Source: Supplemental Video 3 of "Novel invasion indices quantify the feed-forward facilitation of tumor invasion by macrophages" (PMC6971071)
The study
The authors develop an image-analysis method to measure how tumour cells grown in 3D culture invade a surrounding gel, and use it to examine how medium from macrophages affects mouse lung carcinoma cells.

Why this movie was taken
It is part of the basic description of the 3D culture step, before any gel or macrophage medium is used. LLC1 mouse Lewis lung carcinoma cells were dissociated from a monolayer and suspended in 25 µl drops of culture medium containing methylcellulose, hanging from the lid of a dish. The paper tested 500, 1,000 and 2,000 cells per drop; which number was used here is not stated. Single-panel, greyscale transmitted-light view by a compact microscope inside the incubator; no fluorescent marker. Thick or dense cell material looks dark against the bright background. The printed clock (hh:mm:ss) runs from 2 h to 98 h over 49 frames, so about 2 h per frame (the methods give 30 min intervals for 72 h, which does not match). No scale bar.

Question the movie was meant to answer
How do the arrangement, size, shape and density of LLC1 cells in a hanging drop change, if at all, over about four days?

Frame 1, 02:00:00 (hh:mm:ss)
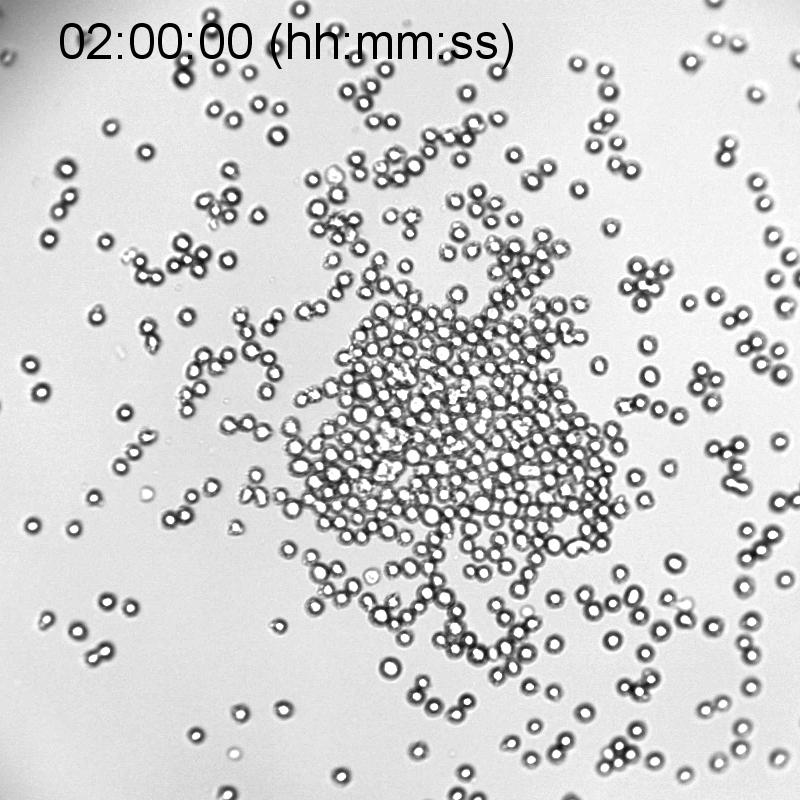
LLC1 carcinoma cells that normally spread on plastic have been separated and left in a hanging drop, where there is no solid floor to grip. Gravity brings them down to the curved liquid-air surface at the bottom of the drop, and methylcellulose thickens the medium and helps keep them together. With no substrate to pull on, cells can hold only each other. In other spheroid-forming lines, integrin-matrix bridges and cadherins make the first contacts, then actomyosin tension compacts the group; which of these LLC1 cells rely on cannot be seen here. The movie tests whether they merely pile up or become a cohesive tissue, and whether that tissue then grows.

At 2 h the cells have gathered but not compacted. Several hundred lie in a loose central raft, probably one to a few cells deep, while many others remain single or in pairs, short chains and small clusters around it. Nearly every cell is still round and refracts light as its own bright-centred sphere, with its outline intact even inside the raft, so cells touch without flattening against each other. The raft's ragged edge and open gaps suggest settling and chance contact more than contractile pulling. A few irregular, granular bodies are probably damaged or dying cells from dissociation.

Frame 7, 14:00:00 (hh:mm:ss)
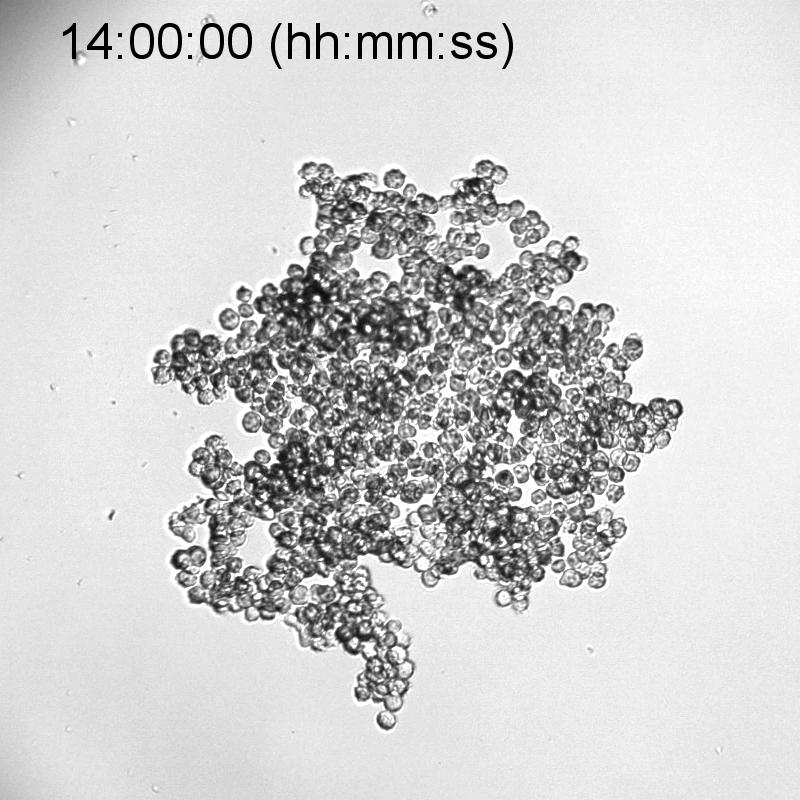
The LLC1 cells have moved from scattered settling to a single, weakly cohesive aggregate. Gathering was fast: by 4 h nearly all the surrounding singles and chains had joined one roughly round sheet, most simply explained by cells sliding down the curved surface to the drop's lowest point rather than by crawling. The few remaining outlying clusters were gone from view by 12 h.

Since then the sheet has rearranged and expanded rather than shrunk. Its outline has shifted between rounded, star-like and lobed, and at 14 h a many-celled arm hangs from its edge without breaking off, so the cells probably now adhere. Its area is about a fifth larger than at 4 h, yet it passes less light on average, and dense patches mark cells stacked several deep. Spreading alone should thin the sheet, so cell material has probably been added, by early division, by cells arriving from outside the view, or by cell enlargement; focus also changed, so this is not proof of growth. Thin areas and holes between the dense patches suggest local clumping, perhaps as cells pull on near neighbours, though drop movement could also reshape so loose a sheet. Most cells remain round and individually outlined, so tissue-like compaction has not happened.

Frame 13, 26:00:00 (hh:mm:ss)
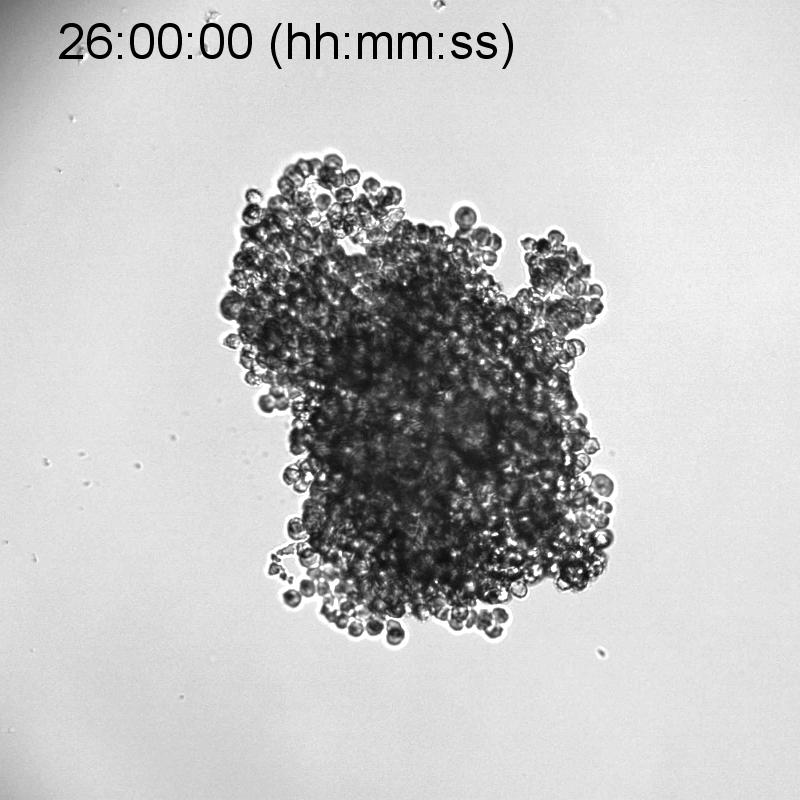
The LLC1 sheet has started to collapse into a thick, three-dimensional mass, the first clear compaction in the movie. It did not shrink steadily: from 14 to 20 h the loose sheet kept reshaping and its area grew by more than a third, still holding holes and individually outlined cells. It also became slightly more opaque meanwhile, so the widening was not just thinning; division is a plausible source, although cell number cannot be read and late-arriving or swelling cells could contribute. Broad stacking then spread from 22 h, most holes closed after 24 h, and between 24 and 26 h the outline lost about a quarter of its area around a core too deep for light to pass or single cells to be resolved. Few cells were left outside, so the smaller area reflects cells piling into depth, not cell loss.

The delay fits adhesions building up until the sheet could transmit actomyosin tension across many cells. The lopsided, elongated shape suggests uneven contraction or folding, and drop movement could have helped. Cells at the rim and in the upper lobes are still round and loosely held, so compaction is incomplete.

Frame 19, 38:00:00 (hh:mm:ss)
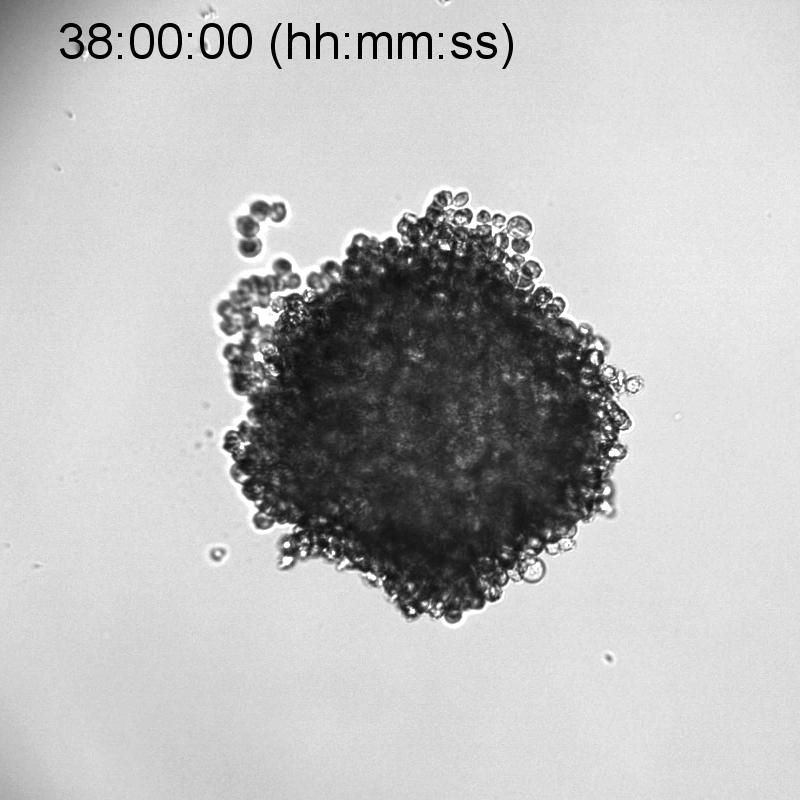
The LLC1 mass is now behaving as one cohesive tissue, rounding up and drawing its loose edges in. The elongated body of 26 h did not contract evenly. At 28 h a many-celled arm still reached out from one side, but by 32 h most arms had shortened around a compact, roughly round core, and the whole outline had fallen to about half its area at 20 h. Rounding like this is expected when adhesion and cortical actomyosin tension give an aggregate an effective surface tension, favouring shapes with less exposed surface. Drop curvature probably helps.

Shrinkage then ended. From about 34 to 38 h the whole outline, loose fringe included, widened again along with the core, by close to a tenth in area from 32 h. Recruiting rim cells can enlarge the core but not the whole mass, so division may now be adding to it, though flattening would look the same. Cells inside are no longer outlined, whereas surface cells remain round and bead-like. A pair of cells lay free beside one lobe at 28 h and a small group at 32 h; a strand from the edge reached out there at 34 to 36 h, and at 38 h a chain of a few cells lies apart, so contacts at the edge are still being made and lost. The remaining lobes shift around the core, perhaps because the whole aggregate turns in the drop.

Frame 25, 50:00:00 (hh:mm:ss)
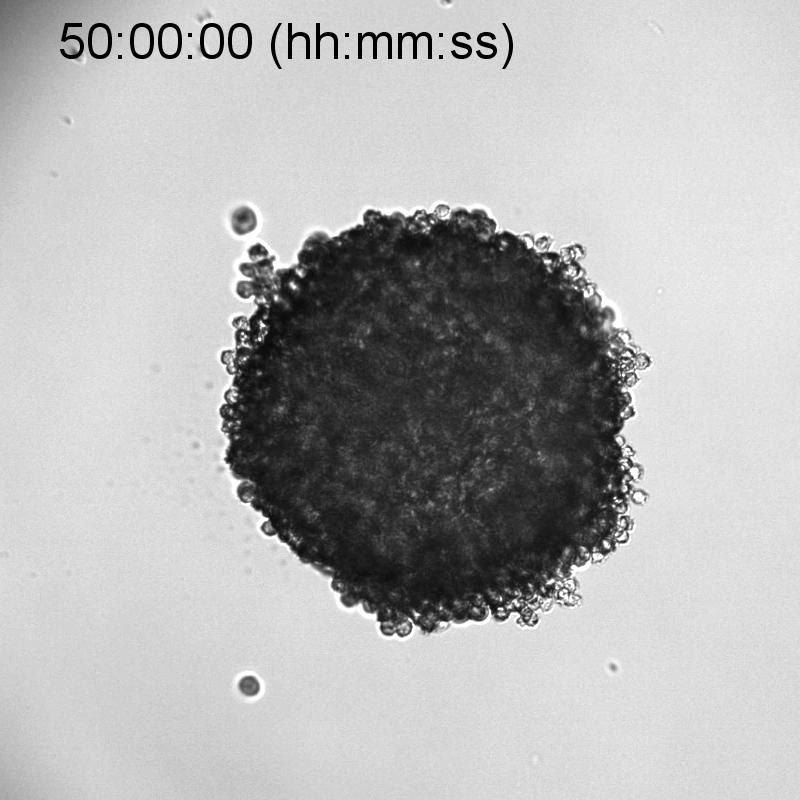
The LLC1 aggregate has become a nearly round spheroid, as expected if cohesion and tension now act across the whole mass. The broad lobes and the gaps beneath them were mostly absorbed by 42 to 46 h. After that the shape changed little, although the rim kept shifting. Surface cells still bulge as separate beads and small tufts, so the mass is cohesive without a smooth, tightly bound outer layer.

The opaque body also widened by about 14% in diameter, and the outline including its fringe by about 7%, so rounding came with net enlargement. Incorporated lobe cells account for much of the difference between the two, and division is a plausible source of the rest. Flattening could also widen the outline, since depth is unseen. The detached chain had separated by 40 h; a pair from it lay near the margin at 42 h and two cells touched the rim there at 44 h, so they probably rejoined. Two others stayed free at 46 h and a single body remained at 48 h. A cluster entered the edge of view at 48 h and was gone at 50 h, so the earlier disappearance of outliers did not mean every cell had been gathered, and late recruitment remains possible.

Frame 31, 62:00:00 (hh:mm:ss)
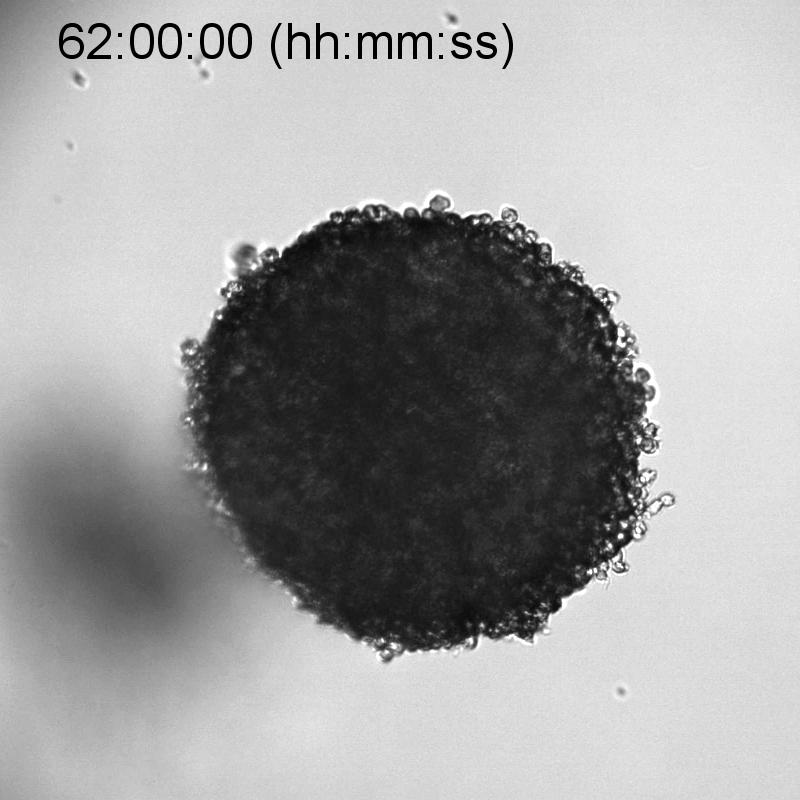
The LLC1 spheroid now appears to be growing, not just gathering and rounding. Its opaque body widened gradually by about 11% over 12 h while staying nearly round. With the large lobes already absorbed and only a few free bodies nearby, visible recruitment can explain little of this, so cell division is the most likely main source, though no mitosis is resolved. The interior also became darker and less mottled, which argues against flattening: a spreading mass should thin and pass more light. Greater depth, tighter packing or both would fit. The side facing away from the blurred shadow that approached from 56 h darkened too, so the shadow alone is not the cause. That shadow could be a cell cluster or debris far out of focus; it is only about a third as wide as the spheroid, so even a whole cluster of that size could supply only a few percent of the volume.

Several rim tufts became smaller, yet surface cells remain bead-like and keep rearranging. One free body stayed nearly in place until the margin and a small cell bridge met it at about 60 h, suggesting that the advancing edge can capture neighbours. Whether that body is a living cell is unclear.

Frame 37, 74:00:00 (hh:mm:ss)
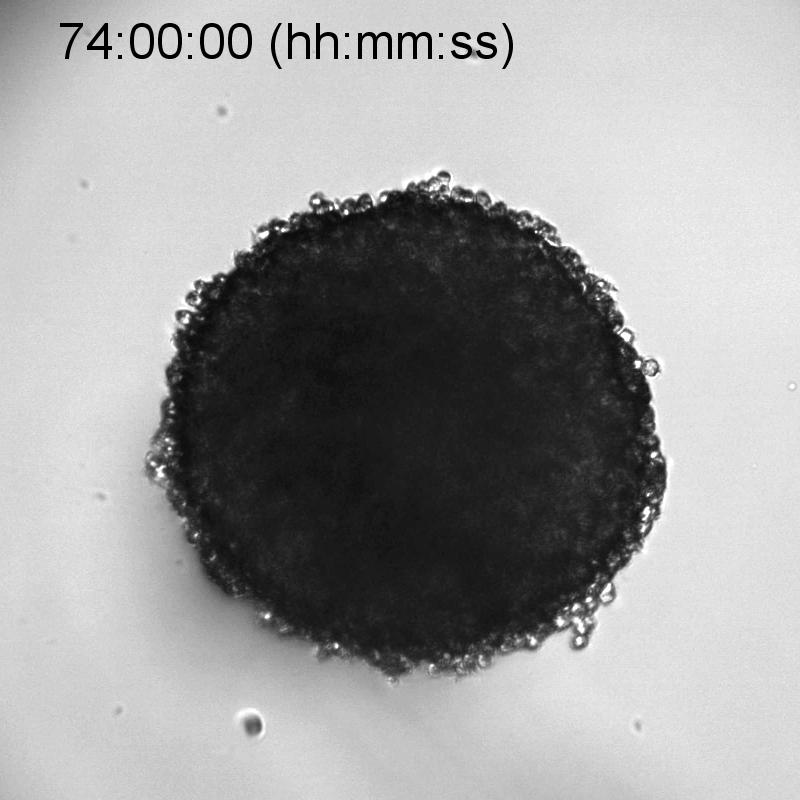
The LLC1 spheroid keeps growing without losing its rounded form: its opaque body widened by roughly another tenth in 12 h, only slightly less than in the previous interval, so no plateau is visible. If depth grew in proportion, volume rose by about a third. The few nearby free bodies cannot supply that much, so division remains the likeliest source, although looser packing or cell swelling could also contribute.

The captured body at the margin became indistinguishable from the rim by about 66 h, which suggests incorporation. Surface cells now form a more even border, but they stay round, rearrange and still make small tufts, so adhesion has not flattened them into a smooth outer layer. A free two-lobed body beside the rim at 70 h was gone by 72 h; it could be a dividing cell or just a touching pair.

The interior darkened again. The blurred shadow slid behind the mass and could explain this locally, but the side facing away from it also lost about a fifth of its brightness, so a thicker or more tightly packed tissue is likely. Whether oxygen-starved or dying cells lie inside cannot be seen.

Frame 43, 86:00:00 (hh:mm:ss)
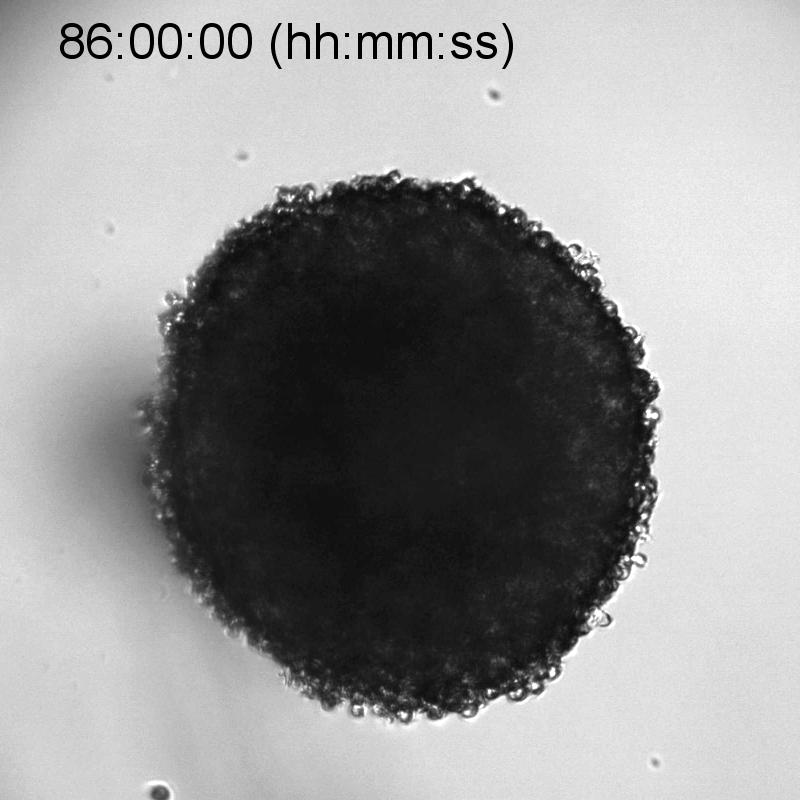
The LLC1 spheroid is still enlarging, but its diameter is growing more slowly. Over 12 h its mean diameter rose about 7%, compared with nearly 10% in the previous 12 h. Because each added layer covers a larger surface, the volume added would be nearly the same if depth kept pace, so this is a slower relative rate rather than a stop. The mass stayed very slightly oval, its long axis about 6 to 7% greater than its short axis, as before, while the direction of that long axis shifted. Turning or tilting of a mass that is not quite spherical could therefore make it seem to lengthen more one way than another.

No large clusters were seen joining, so division remains the likeliest source. The blurred shadow reappeared beside the mass from 76 h, still far out of focus, so it shows no sign of having been absorbed. The slowing may reflect limited supply. At about 30 rim-cell diameters across, many inner cells probably lie far from medium, and in other tumour spheroids nutrient and oxygen gradients confine division to outer layers (PMC7455028). The opaque core hides whether that holds here.

At the rim, a tuft with a notch beside it at 82 h had largely smoothed out by 86 h, so small irregularities still get reabsorbed. Surface cells nonetheless stay round and bead-like, without forming a smooth, flattened outer layer.

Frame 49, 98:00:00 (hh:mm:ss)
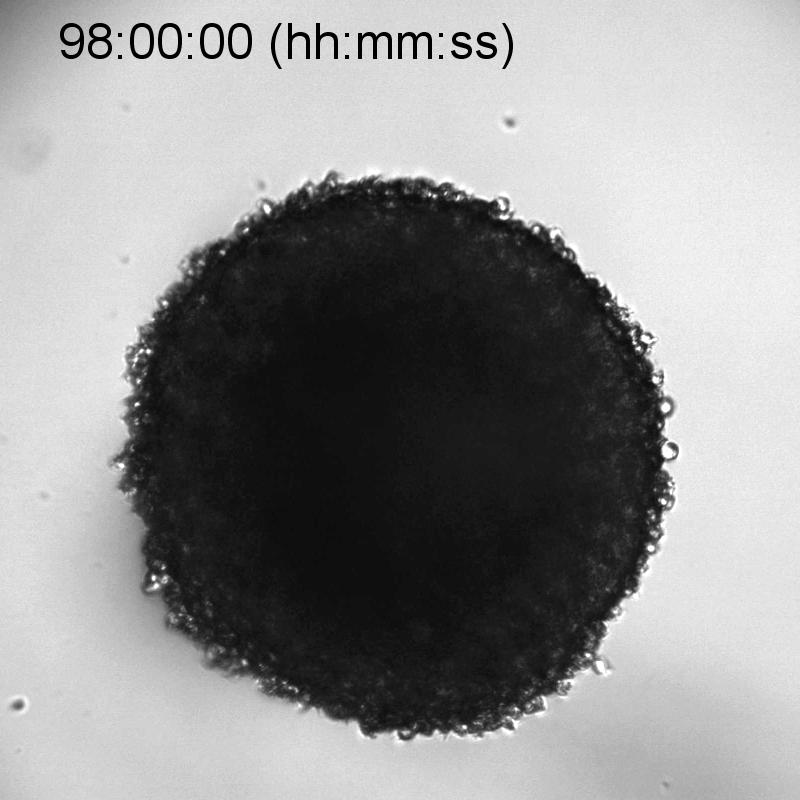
The LLC1 spheroid is still growing at four days and remains nearly circular. Its mean diameter rose by 5 to 6% over 12 h, a little less than in the previous interval and clearly less than at 62 to 74 h, but without a plateau. If depth keeps pace, the volume added in each interval is still similar, as expected when a mass grows mainly near its surface, although the movie cannot show where cells divide. The slight ovalness eased, with the long axis now about 5% greater than the short one; tilting, or growth evened out by tissue tension, could explain so small a change. No cell clusters were seen joining, so division remains the likeliest source. The interior darkened further, fitting thicker or denser tissue. Any oxygen-poor or dying core is still hidden.

A thin body with frayed strands drifted in at 92 h, touched the rim at 94 h, lay along it at 96 h and was gone from view by 98 h. Its arrival from outside suggests a fibre rather than an invasive cell protrusion. Surface cells stay round and rearrange into small tufts and notches, so LLC1 cells have built a cohesive, dense spheroid without a smooth, flattened outer layer.

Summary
LLC1 cells in a hanging drop have no solid floor to grip, so gravity gathers them and their contacts build a tissue. At 2 h most are round and separate around a loose raft; by 4 h nearly all have joined one sheet, probably by sliding to the drop's lowest point. Until about 20 h the loose, holed sheet keeps reshaping and widens by over half in area while becoming more opaque, so cell material is probably being added. From 22 to 26 h cells stack, most holes close and the outline draws in sharply, probably as adhesions become strong enough to transmit actomyosin tension. The outline is smallest at about 32 to 34 h, half its peak area. From 28 to 46 h the mass absorbs its arms and lobes, leaving a nearly round spheroid by 50 h. From 50 to 98 h its opaque body enlarges by nearly 40% in diameter and keeps darkening. Few cells remain free to join, so division is the likeliest source. Diameter growth is slower after 74 h but has not stopped, and surface cells remain round and bead-like.

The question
The movie answers clearly for arrangement and outline, and partly for size and density. Scattered single cells (2 h) become a loose sheet (4-20 h), a lopsided thick mass (26 h) and a nearly round spheroid (50 h), which stays within a few percent of circular through 98 h. The projected area rises to 20 h, falls by half on compaction to about 32 h, then rises steadily: frames at 50, 74 and 98 h show continued widening. Opacity rises steeply at 22-28 h, changes little until about 50 h, then increases through 98 h, showing thicker or more tightly packed tissue, but these cannot be separated. Without a scale bar, depth view or cell count, absolute size, volume, true density and division remain unmeasured. One drop also cannot show variability.

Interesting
1. Compaction is delayed, then abrupt: cells touch by 4 h but collapse inward only at 22-26 h, after the sheet has widened. In the same study's HT1080 drop (Supplemental Video 1) the sheet shrinks from the first hours and is about a third of its 2 h area by 12 h, so the delay is not simply a feature of hanging drops. LLC1 adhesion or matrix may need to reach a threshold after dissociation; in other lines E-cadherin and actin drive aggregation and compaction (PMC6361217). The timing is clear; the cause is a guess, since cell numbers may differ and drop movement could contribute. Test by imaging cadherins and fibronectin, blocking each, and inhibiting myosin II in replicate drops.

2. Surface cells never flatten into a smooth layer, even at 98 h. Weak cadherin adhesion or low surface tension could explain this, and might ease cell release. The appearance is clear; the meaning is uncertain. Test with junction and actin staining, parallel-plate compression and cadherin overexpression.

3. Diameter gain falls from about 10-12% per 12 h to 5-7% after 74 h. If the mass is roughly spherical, the volume added per interval is nearly constant, so relative growth slows while absolute growth does not. Division may be becoming confined to an oxygenated rim, though tilting or flattening could mislead. I am fairly sure of the slowing, less of the cause. Test with EdU, pimonidazole and cleaved caspase-3 on sections, plus volume measurements by light-sheet imaging of cleared spheroids.

